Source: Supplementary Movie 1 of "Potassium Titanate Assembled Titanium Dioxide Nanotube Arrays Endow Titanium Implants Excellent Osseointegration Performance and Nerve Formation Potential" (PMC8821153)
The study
The authors coat titanium, a bone implant material, with titanium dioxide nanotubes carrying potassium titanate nanorods (K2Ti6O13-TiO2), and test how mesenchymal and neural stem cells behave on this surface.

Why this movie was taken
It is part of the functional test of neural stem cells (NSCs; apparently mouse, judging from the PCR markers) kept for 7 days on the hybrid nanorod arrays. The cells are loaded with the calcium dye Fluo-4 AM (green, brighter when intracellular calcium rises), stimulated with the neurotransmitter GABA and filmed by confocal microscopy. Single panel, one green channel, black side borders. The methods give one image per second; the file repeats frames (about 481 distinct of 2884). No clock or scale bar is visible, and the moment of GABA addition is not stated.

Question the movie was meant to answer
Does intracellular calcium in these cells change upon GABA stimulation, and if so, in which cells and when?

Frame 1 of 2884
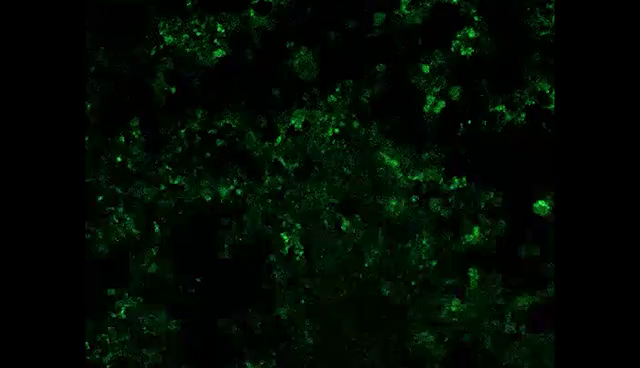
Neural stem cells, and probably some of their differentiating progeny, lie in irregular clusters and a loose patchwork separated by dark, apparently cell-poor gaps. By its file number this is the titanate nanorod culture at day seven, but the file labelled as the plastic-plate control opens on these same cells, so the substrate is uncertain. Esterases trap Fluo-4 in the cytosol, where calcium binding brightens it. The experiment probes whether these cells can turn GABA into a calcium signal. In other immature neural cells, the importer NKCC1 keeps internal chloride high, so opening GABA-A receptors lets chloride leave, depolarizes the membrane and opens voltage-gated calcium channels; knocking NKCC1 down removes GABA's calcium rise in neural progenitors (PMC3904109). Mature neurons, which export chloride through KCC2, are usually inhibited instead, so a rise would show responsiveness but not by itself mature neuronal function.

Most cells start with dim Fluo-4 signal, consistent with low resting calcium, while scattered small groups and one isolated rounded cell are brighter. Those could hold more calcium, but Fluo-4 is not ratiometric, so heavier dye loading, piled-up cells or, in the rounded cell, poor health could explain them equally well. Clear neurite networks cannot be resolved through the compression. One frame cannot reveal a response, and GABA's arrival is unmarked, so this is a provisional starting state against which each cell must be compared with itself.

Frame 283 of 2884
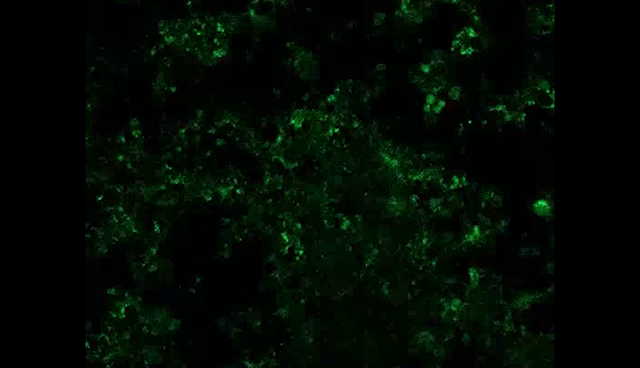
The cells hold calcium nearly steady over this interval, roughly 47 s if each distinct image is one second. No attached cell or cluster shows a lasting Fluo-4 rise that stands clear of the flicker, and no wave passes between neighbours. Pumps and exchangers are probably balancing a small resting leak. Either GABA has not yet arrived or these cells have not answered it; the movie cannot say which. Coordinated spontaneous calcium transients, common in other developing neural cultures, are not evident either, though compression could hide small or brief ones.

The exception is a small bright body in the loose patchwork on the side of the culture opposite the isolated cell. It dims by about half near 25 s, flares again near 34 s and shifts by about its own width while its neighbours stay put. That behaviour suits a loose, rounded cell or dye-filled fragment moving through focus better than a calcium transient in an attached cell.

The brighter groups and the isolated rounded cell stay bright throughout, which favours lasting differences in dye load, thickness, resting calcium or health over transients caught midway. The culture as a whole begins a slight, gradual fade, more likely bleaching or dye loss than a shared calcium fall. Because the attached cells keep their positions, later brightening can be judged cell by cell.

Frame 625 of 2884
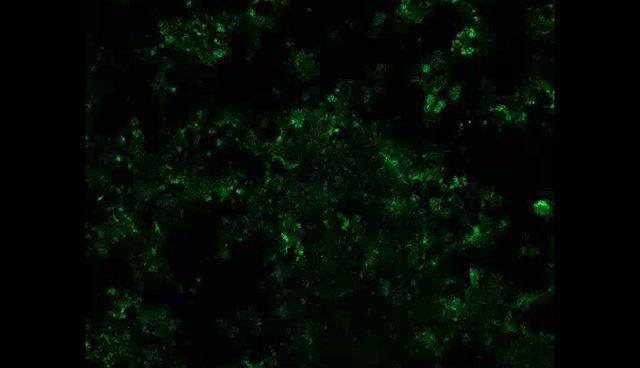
The cells still hold calcium near its resting level, now for about 104 s from the start if each distinct image is one second. No attached cell or cluster brightens and stays above its own earlier Fluo-4 signal, and no rise spreads between neighbours. The tight group of rounded cells keeps its signal and the isolated cell keeps about nine tenths, which further favours lasting differences between cells over slow transients.

Some bright cells do lose signal. A small bright pair in the central patch dims by about 15 to 20%, and part of a cluster near the isolated cell brightens for several seconds around 57 s, then settles roughly a quarter below its earlier level. Both losses exceed the few per cent lost by the culture as a whole and last to the end of the interval. Calcium clearance, dye leak or slight rounding and movement of the cells could each cause them. The brief rise is too short and too local to separate from compression.

The small loose body opposite the isolated cell dims and partly brightens again while shifting, as before. The most economical reading is that GABA has not yet reached these cells. If it has, their receptors may be too few, or chloride flow may depolarize them too little to open voltage-gated calcium channels. Transients lasting only a few seconds could be missed here.

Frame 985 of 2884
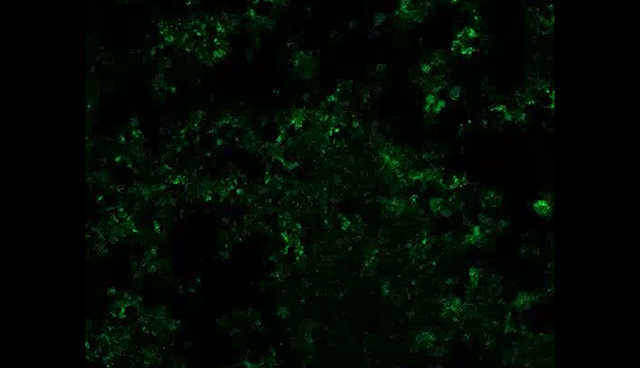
One elongated cell with a thin process, in the loose patch on the isolated cell's side of the culture, begins to raise its calcium near the end of this interval, about 155 s into the recording if each distinct image is one second. Its Fluo-4 signal, steady for the previous 40 s or more, climbs by about a third within roughly 10 s and is still rising at 164 s. The cell body keeps its place and its neighbours within a few cell widths stay flat, so focus drift or a shared change in illumination is an unlikely cause.

If GABA has arrived, chloride leaving through GABA-A receptors could have depolarized this cell and opened its voltage-gated calcium channels. Store release, a spontaneous transient or early membrane failure would look the same so far. No calcium rise passes to other cells, so the signal is private to this one.

Elsewhere the cells remain at rest. They dim together by a few per cent, smoothly and without a step, which suits bleaching or dye leak better than a shared calcium fall, and there is no gradual shared rise such as metabotropic GABA-B signalling or calcium overload under illumination could give. The tight rounded group holds its Fluo-4 and the isolated cell most of it, so their membranes are probably intact enough to retain the dye.

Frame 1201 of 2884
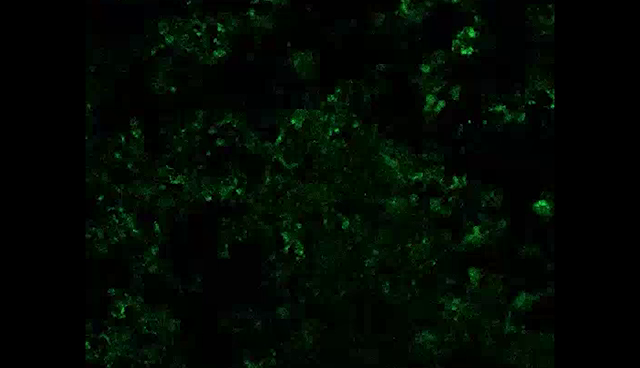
The elongated, process-bearing cell sustains its calcium rise, reaching about 50% above its earlier Fluo-4 signal near 200 s if each distinct image is one second. After the quick climb it levels off at roughly 40% above rest, then creeps upward, and its process appears to brighten with the body. More than 35 s of elevation points to continued entry, store release or slowed removal, not one brief opening of voltage-gated channels. Lasting GABA exposure could maintain such a plateau, but so could a slow spontaneous transient or failing calcium removal. Its neighbours do not follow, so no wave spreads through gap junctions or released transmitter. With a single cell active, a response shared by the population is not evident.

The tight rounded group, the trio of rounded cells below it and the isolated cell keep most of their Fluo-4 signal. At the very end several faint cells in the central patch, including a dim, elongated cluster, abruptly lose signal while brighter neighbours hold theirs. A real calcium fall is possible, for instance if GABA hyperpolarized cells with low internal chloride. But resting calcium leaves Fluo-4 little room to fall, and the loss coincides with blockier, coarser detail across the whole culture, so compression is the likelier cause. The active cell stays bright through that change, which makes its own rise unlikely to be a compression effect.

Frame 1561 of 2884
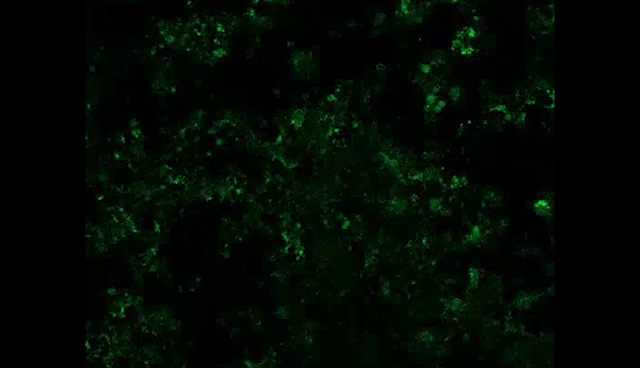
The process-bearing cell now brings its calcium back down. From its peak near 200 s, if each distinct image is one second, its Fluo-4 signal falls to half its rise by about 232 s and reaches its earlier level by about 242 s, where it stays to 260 s. Measured at half height the whole event lasts about 70 s. Pumps and exchangers clearing calcium as entry or store release wanes would give this course, and it is what a regulated transient should do. Whether GABA triggered it cannot be said, since the addition is unmarked. Gradual receptor desensitization would also suit such a decline, but that is a guess.

No other attached cell shows a comparable rise, and none is recruited as this one recovers. The small loose body opposite the isolated cell flares briefly near 240 s and dims again, as it has before.

The faint elongated cluster in the central patch, which seemed to lose signal at the end of the last interval, is discernible again, so that dimming was most likely compression and not GABA inhibition. The tight rounded group and the isolated cell look slightly dimmer by the end but remain among the brightest. A slow loss would suit bleaching or dye leak better than synchronized calcium removal.

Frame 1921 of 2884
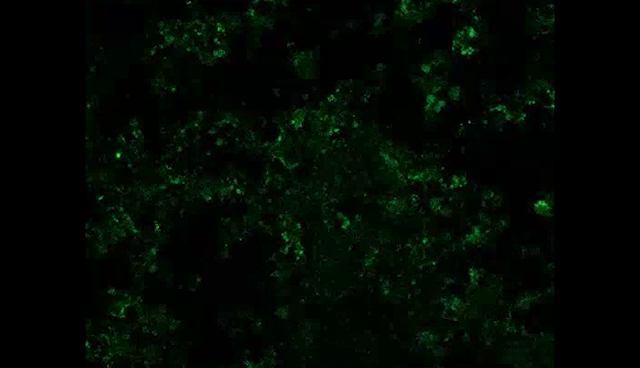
The process-bearing cell, whose calcium had returned to its earlier level, now loses still more Fluo-4 signal. From about 265 s, if each distinct image is one second, it drops below where it stood before its transient and ends the interval about a quarter lower, after allowing for the dimming shared by the culture. Calcium starting near rest has little room to fall this far. Dye leaving through a weakened membrane, or the cell rounding or lifting out of focus, is more likely, which leaves open that its transient accompanied injury and was not a healthy response.

The small body in the loose patchwork opposite the isolated cell brightens again near 296 s, dips, and is among the brightest points by 320 s. This only restores the signal it had at the start of the recording, and the body still shifts slightly while its neighbours stay put. A loose cell or dye-filled fragment moving through focus explains that better than a first calcium response; a calcium rise in a failing cell remains possible.

The neighbours of both stay near rest, so no calcium wave spreads. If GABA is present, the cells share no lasting answer to it.

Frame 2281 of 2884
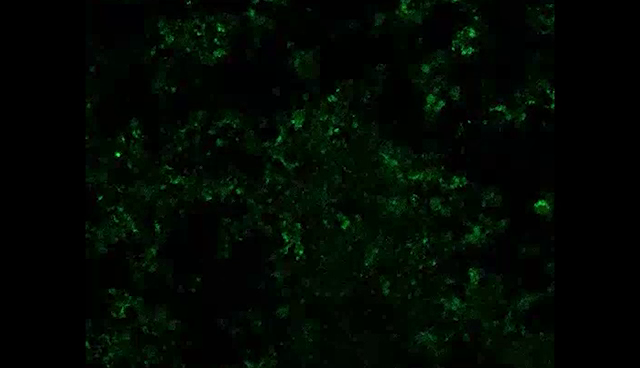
The small loose body keeps most of its brightness to about 380 s, if each distinct image is one second. Its Fluo-4 signal weakens to a low near 370 s, then strengthens again, and it drifts by up to about half its width while nearby cells stay put. Calcium entry restarting in a failing cell could do this, but so could a rounded cell or fragment rocking through focus. One dip is not enough to call an oscillation.

The process-bearing cell stays about a quarter below its level before its transient and does not fire again. If its calcium machinery were intact and GABA still present, a second rise would be possible; its silence fits desensitized receptors, washed-out transmitter or a cell that has lost dye, and the movie cannot choose among these.

A faint cell in the central patch gains about a third of its signal between roughly 340 and 360 s, but it is so close to the dark level that compression could produce the change. The cells nearest each of these stay near rest, so no signal spreads and a population-wide response is not evident.

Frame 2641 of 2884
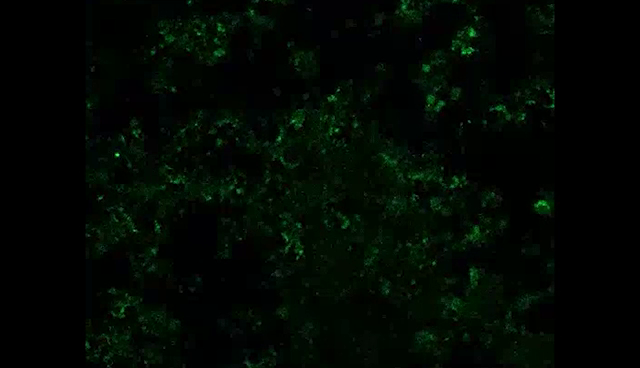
The cells still hold calcium near rest at about 440 s, if each distinct image is one second, and no new attached cell begins a clear transient. The small body remains bright, with its Fluo-4 signal weakening and strengthening without returning to its faintest state. Continued calcium entry, store release or failing removal could sustain this in a cell.

The body is smaller than the surrounding cell bodies, however, and it shifts by most of its own width and partly returns while its neighbours stay put. It is therefore more likely a loosely attached, rounded cell or a dye-filled fragment bobbing through focus than a cell answering GABA from within the culture.

The process-bearing cell stays dim, well below its level before the earlier transient, so whatever dye or focus it lost has not come back. The faint cell in the central patch that had gained signal gives it up by about 420 s, without recruiting its neighbours. A dip across the central patch near 400 s mostly recovers, as compression would produce, and no rise spreads. A shared GABA response is still not evident.

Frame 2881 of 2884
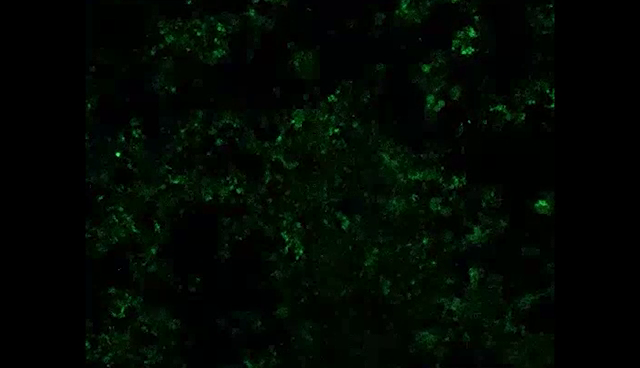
The cells end the recording, about 480 s in if each distinct image is one second, with calcium near rest and no shared answer to GABA. Compared with the start, the trio of rounded cells and the isolated cell have each lost about 40% of their Fluo-4 signal and the tight rounded group about 10%, in a slow decline that fits bleaching or dye leak better than calcium removal. One spot at the edge of the central patch brightens by about a quarter around 467 s and fades by the end. Several other cells fluctuate this much at unrelated times, so it cannot be separated from flicker.

The small loose body remains bright about three minutes after its latest brightening and again shifts while its neighbours stay put, strengthening the case for a loose, failing cell or dye-filled fragment over a regulated response. The process-bearing cell that rose and recovered earlier ends faint, at little more than half its level before the rise.

The movie therefore shows one slow, self-limited calcium transient in a single cell and no population response. Weak receptors, low internal chloride or too few calcium channels could explain the general silence, but without GABA's arrival time or a positive control, the other cells cannot be called unresponsive.

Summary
Neural stem cells, probably with some differentiating progeny, trap Fluo-4, which brightens when it binds calcium. In other immature neural cells, GABA-A receptors let chloride leave, which depolarizes the cell, opens voltage-gated calcium channels and raises calcium within seconds. Pumps and exchangers then clear it.

Here nearly all cells hold calcium near a steady level throughout, roughly 480 s if each distinct image is one second. One elongated cell with a thin process is the clear exception. Its Fluo-4 signal starts to climb near 155 s, gains about 40% within some 12 s, peaks about 50% above rest near 200 s and is back by about 242 s, while its neighbours stay flat. From about 265 s it drops below its earlier level and does not recover. A small body elsewhere dims and brightens from the first minute onward and shifts by about its own width, so its bright phase after 296 s is a re-brightening, probably of a loose cell or fragment. The whole culture fades smoothly, by about a quarter in the typical cell, and the isolated bright cell by about 40%, which fits bleaching or dye leak. No calcium wave spreads.

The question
The movie answers only partly. Calcium does change in one attached cell, rising between frames 931 and 1211 and returning by about frame 1446, but no population-wide rise occurs: the other cells keep much the same pattern, slowly fading, in frames 1, 625, 1561, 2281 and 2881. Because GABA's addition is unmarked, this transient cannot be tied to it, and one cell alone could equally be spontaneous or injured. In neurons derived from mouse embryonic stem cells, GABA raised calcium in every tyrosine hydroxylase-positive cell at day 13 and in about a quarter by day 21, as internal chloride fell (PMC3285205), so silence in most cells could reflect chloride state as well as missing receptors. Compression could hide small or brief transients, and there is no positive control.

The comparison between surfaces cannot be made from these files. The movie labelled as the plastic-plate control shows the same field, with the same events at the same times, so it is not an independent culture and the substrate seen here is uncertain.

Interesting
First, the process-bearing cell's transient lasts about 70 s at half height, far longer than one opening of voltage-gated channels, and is followed by a lasting loss of signal. Sustained entry under GABA, slow store release, or calcium overload before dye loss could explain it; confidence in the event is high, in its cause low. Timed GABA with bicuculline, and a viability stain afterwards, would separate these.

Second, rounded groups and the isolated cell stay brighter than the patches, yet the tight group loses only about 10% while the trio and the isolated cell lose about 40%. They may differ in dye retention, thickness, resting calcium or cell type. Ratiometric Fura-2 imaging, followed by staining the same cells for nestin, βIII-tubulin and GFAP, would test this.

Third, the culture shows no evident coordinated activity. Cells may lack coupling, receptors or calcium channels, or have low internal chloride; confidence is low because small events could be lost. Uncompressed imaging with timed GABA, then potassium chloride and ionomycin, plus bumetanide if a response appears, would distinguish these.

